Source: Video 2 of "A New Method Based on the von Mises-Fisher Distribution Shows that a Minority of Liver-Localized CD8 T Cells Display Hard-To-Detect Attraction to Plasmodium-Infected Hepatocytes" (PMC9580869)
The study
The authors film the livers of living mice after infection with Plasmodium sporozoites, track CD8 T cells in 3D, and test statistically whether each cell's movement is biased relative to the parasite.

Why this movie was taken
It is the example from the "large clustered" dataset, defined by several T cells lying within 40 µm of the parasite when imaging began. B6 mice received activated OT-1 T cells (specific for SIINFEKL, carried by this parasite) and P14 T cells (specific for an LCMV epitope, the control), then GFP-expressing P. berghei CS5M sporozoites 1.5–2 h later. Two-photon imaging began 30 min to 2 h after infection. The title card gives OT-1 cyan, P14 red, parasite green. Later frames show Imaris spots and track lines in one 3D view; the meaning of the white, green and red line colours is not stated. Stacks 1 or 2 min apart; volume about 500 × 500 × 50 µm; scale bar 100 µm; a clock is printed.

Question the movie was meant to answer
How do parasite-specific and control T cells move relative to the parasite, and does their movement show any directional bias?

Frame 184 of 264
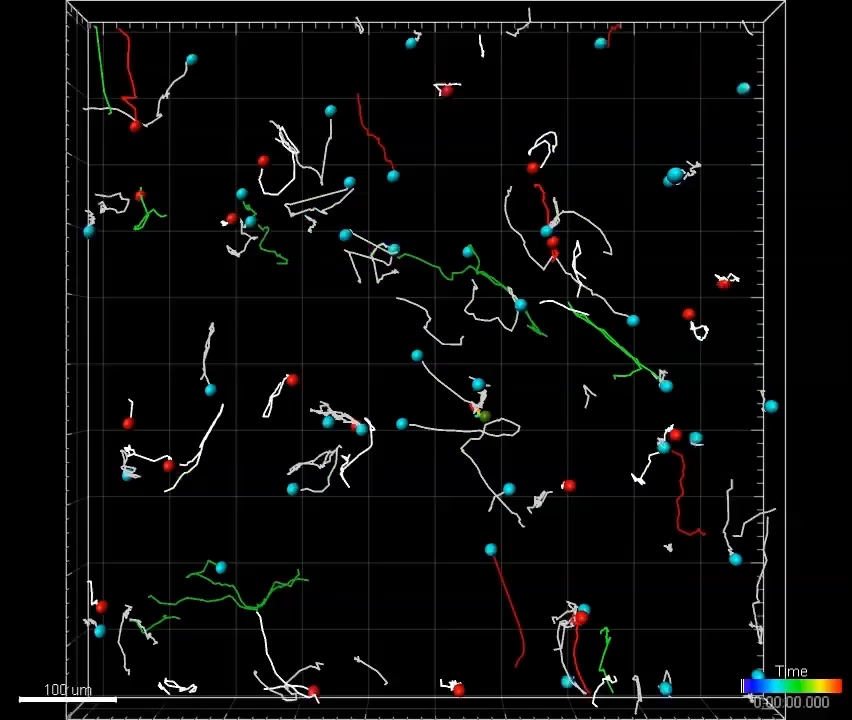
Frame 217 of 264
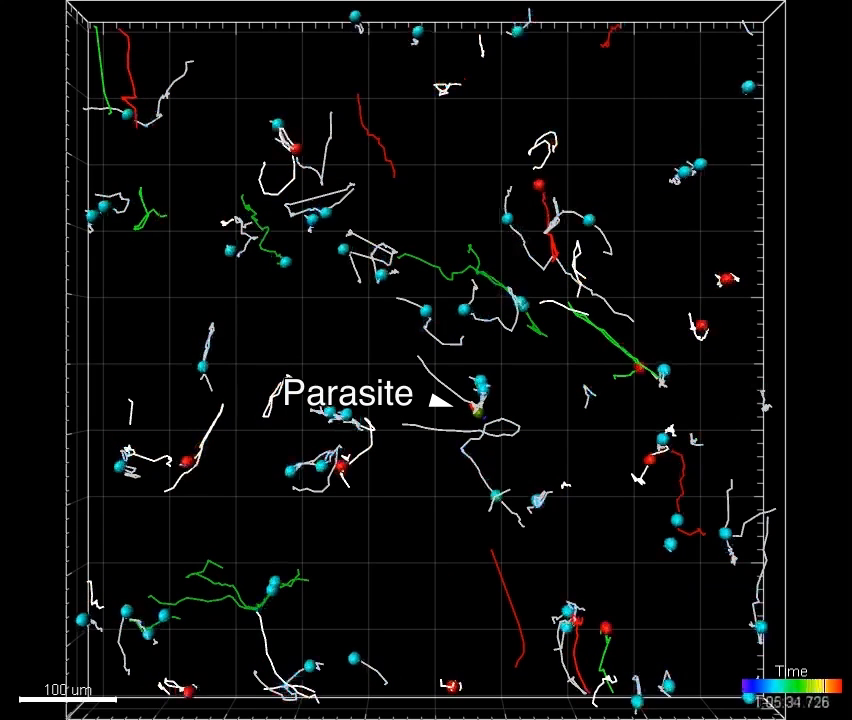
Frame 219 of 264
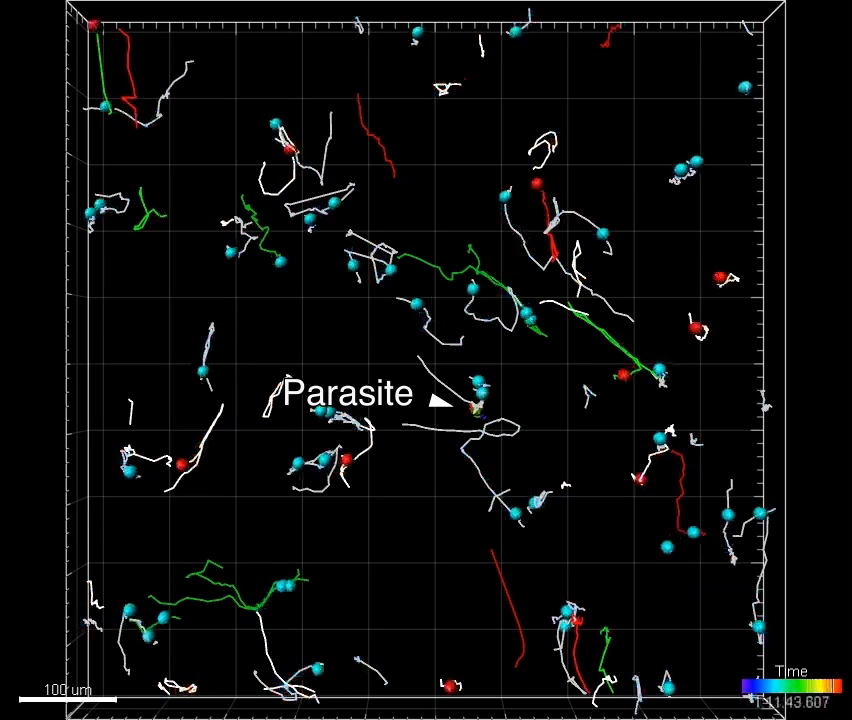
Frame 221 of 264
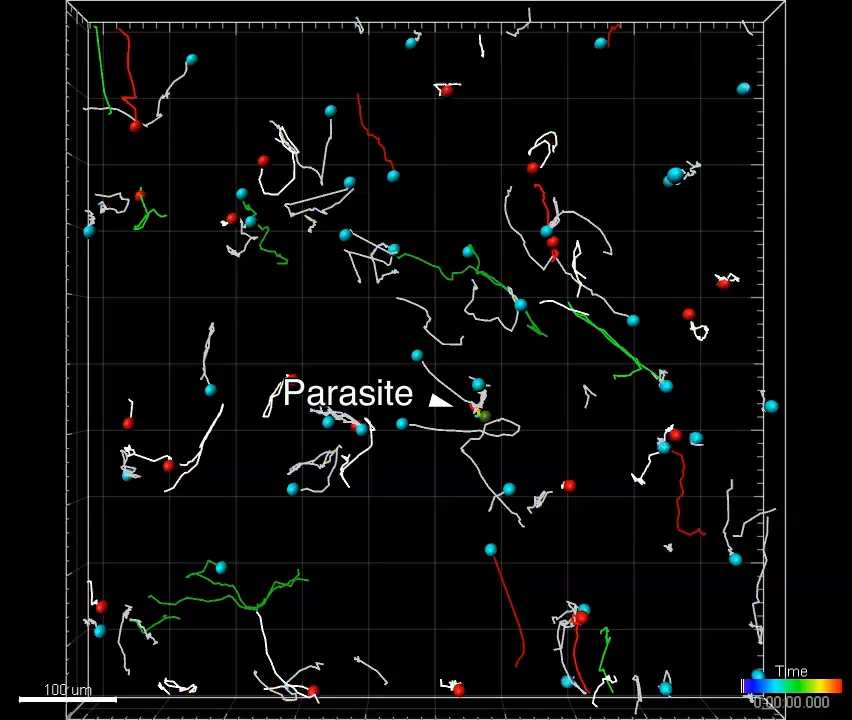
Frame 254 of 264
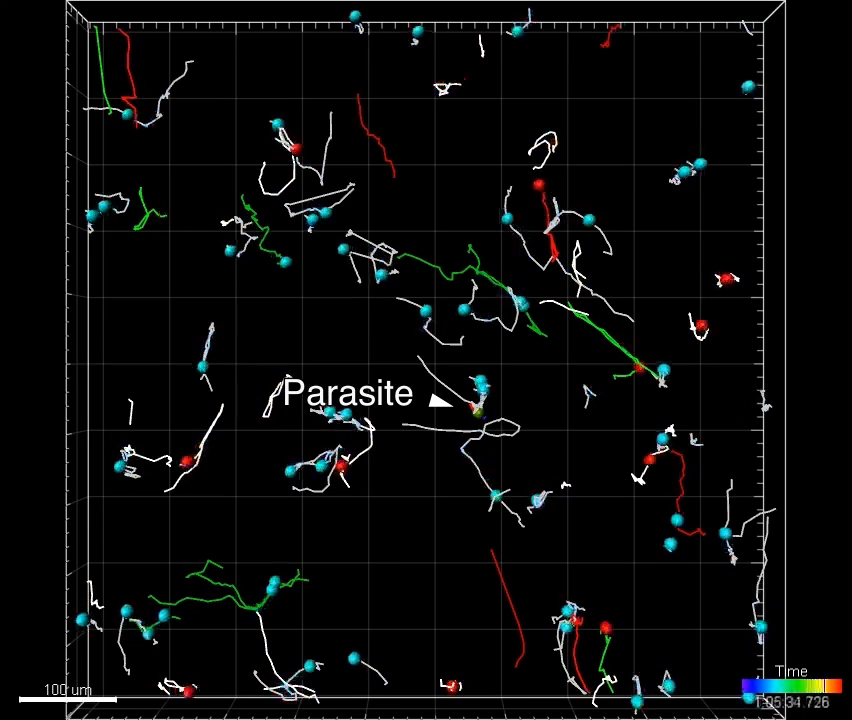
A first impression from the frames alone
A larger, mixed and persistent T cell group away from the parasite. Seen: several OT-1 spots and at least one P14 spot make short, knotted, back-and-forth tracks here through the whole run. At the end about four OT-1 spots and one P14 spot lie in this small region, more cells than remain at the parasite. The raw view shows OT-1 cells lingering among fragments carrying P14 and GFP-channel signal, with one body bright in all channels early on. Inference: this could be an unmarked or dead parasite, a phagocyte presenting antigen, a sticky or narrow vessel segment, or a chance concentration. Because P14 cells share it, SIINFEKL recognition alone is not sufficient. It matters because it gives an internal comparison for how much clustering the liver produces without a marked parasite.

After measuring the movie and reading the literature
A chance-sized T cell group off the parasite
In one movie, four parasite-specific T cells and one control T cell end up together about 0.1 mm from the marked malaria parasite, but randomly shifting the same cells' tracks usually makes a group at least this large somewhere in the field.

What could not be tested comes first: there are no exact 3D counts, no parasite-free movie and no phagocyte or vessel marker, so the cause of this grouping is open.

Activated CD8 T cells crawl through liver sinusoids and can gather around malaria liver stages. The first reader saw a larger, mixed group away from the marked parasite. The cells are there. Three OT-1 cells stay for 33-37 of 37 frames; a fourth is tracked for the last part, and one P14 cell is nearby in at least 28 of 37 frames (hidden behind another spot in frame 184). OT-1 numbers exceed those at the parasite in 18 of 37 frames, including the last 12, tie in 13 and fall below in 6. The site is about 116 µm away if the grid is 50 µm. The later frames are a replay.

Is it more than chance? I compared the largest circle count in the field with fields in which every track was shifted at random. The group ranks first or second, but shifted fields match or beat it in 60-74% of runs, and three other places come close. In the final frame P is 0.28-0.87. At a point named in advance such a count would be rare, but this one was chosen after looking. A similar scan finds the mixed parasite cluster in Movie 1 at P = 0.01, fading to 0.135, and misses it with OT-1 alone, so a weak real cluster could be missed.

The group's cells are no more confined than others. The all-channel body looks like an OT-1 cell over an orange fragment; they separate. Displayed green includes cyan cells, so it does not show GFP.

Figure S2 appears to plot these tracks in 3D, with the group at roughly one depth. Its caption says unclustered. Counts at the parasite resemble the first-contact experiment of Fig. 3 and Fig. S9Aii, except that I count one nearby cell at the start where the paper has none. I infer that the movie is that experiment, not the large clustered set named under Fig. S1. A parasite that never held more than three T cells is easily outnumbered.

Best explanation: a chance-sized concentration of slow cells, about 70%. Lingering at phagocytes, or at a lost parasite, remains possible. One P14 cell cannot rule out antigen recognition, since non-specific cells join antigen-driven clusters.

Movie 1 has a stronger candidate, an untracked OT-1 group with P below 0.05 in 4 of 7 dependent frames. Counting cells around random points in 3D, including the parasite-free data, would settle how much clustering the liver makes alone.

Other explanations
1. Lingering at phagocytes or debris carrying the red label (about 15%). FOR: red/orange fragments and a large stellate red body lie beside the group; the Movie 1 group also sits by red bodies. AGAINST: other large red bodies lack such groups (a check maps, by eye). No marker; untested.
2. Unmarked or destroyed parasite (about 8%). FOR: 100,000 sporozoites were given, and real clusters can be mixed. AGAINST: no distinct parasite-like GFP body seen, but cyan cells and autofluorescence also fill displayed green. A dead or out-of-volume parasite is untested.
3. Narrow or sticky sinusoid segment (about 5%). FOR: shared routes, both specificities. AGAINST: step sizes are ordinary. No vessel label; untested.
4. Depth projection or tracking artefact (about 2%). Fig. S2 shows the tracks together at roughly similar height; read by eye.
One P14 cell does not show that SIINFEKL recognition is insufficient: non-specific T cells are reported to be attracted to antigen-driven clusters.

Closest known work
Nearest: PMC6764016 (opened at passages): counts T cells within 40 µm of infected hepatocytes, compares a random (Poisson) model, and reports non-specific cells attracted to clusters; no counts at parasite-free points in the passages read. PMC9580869 (source, opened): same tracks in Fig. S2, fake-parasite direction test in Fig. 6; no count around non-parasite points found. PMC3743839 (opened at passages): adoptively transferred CD8 T cells stay immotile in sinusoids of P. yoelii-infected mice without contacting infected hepatocytes; other species, no mixed-group count. PMC10556561 (not opened; abstract opening only): liver CD8 T cells perform correlated random walks in sinusoids. Left as new: only a count of one mixed group away from a marked parasite, and that it does not exceed chance.

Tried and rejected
All-channel body as a parasite: rejected as overlay, by eye. Unusual confinement: rejected. Depth projection: not supported. Red debris as a landmark: 0 of 13 stable red objects inside the circle; 1 of 2 stable orange ones inside, which 3% of random circles match, but it is 15 px in area and N is 2, so not relied on; it counts mildly for the debris rival. Raw-view counts at the group: 2-4 OT-1 in 6 frames, field maximum elsewhere in all 6 and not above chance (P 0.22-1.0); in cyan area the group exceeded the 95th percentile of random circles in 5 of 7 frames, which goes against my reading at a fixed point, but larger areas existed elsewhere in 7 of 7. First run of the scan printed nothing; redone.

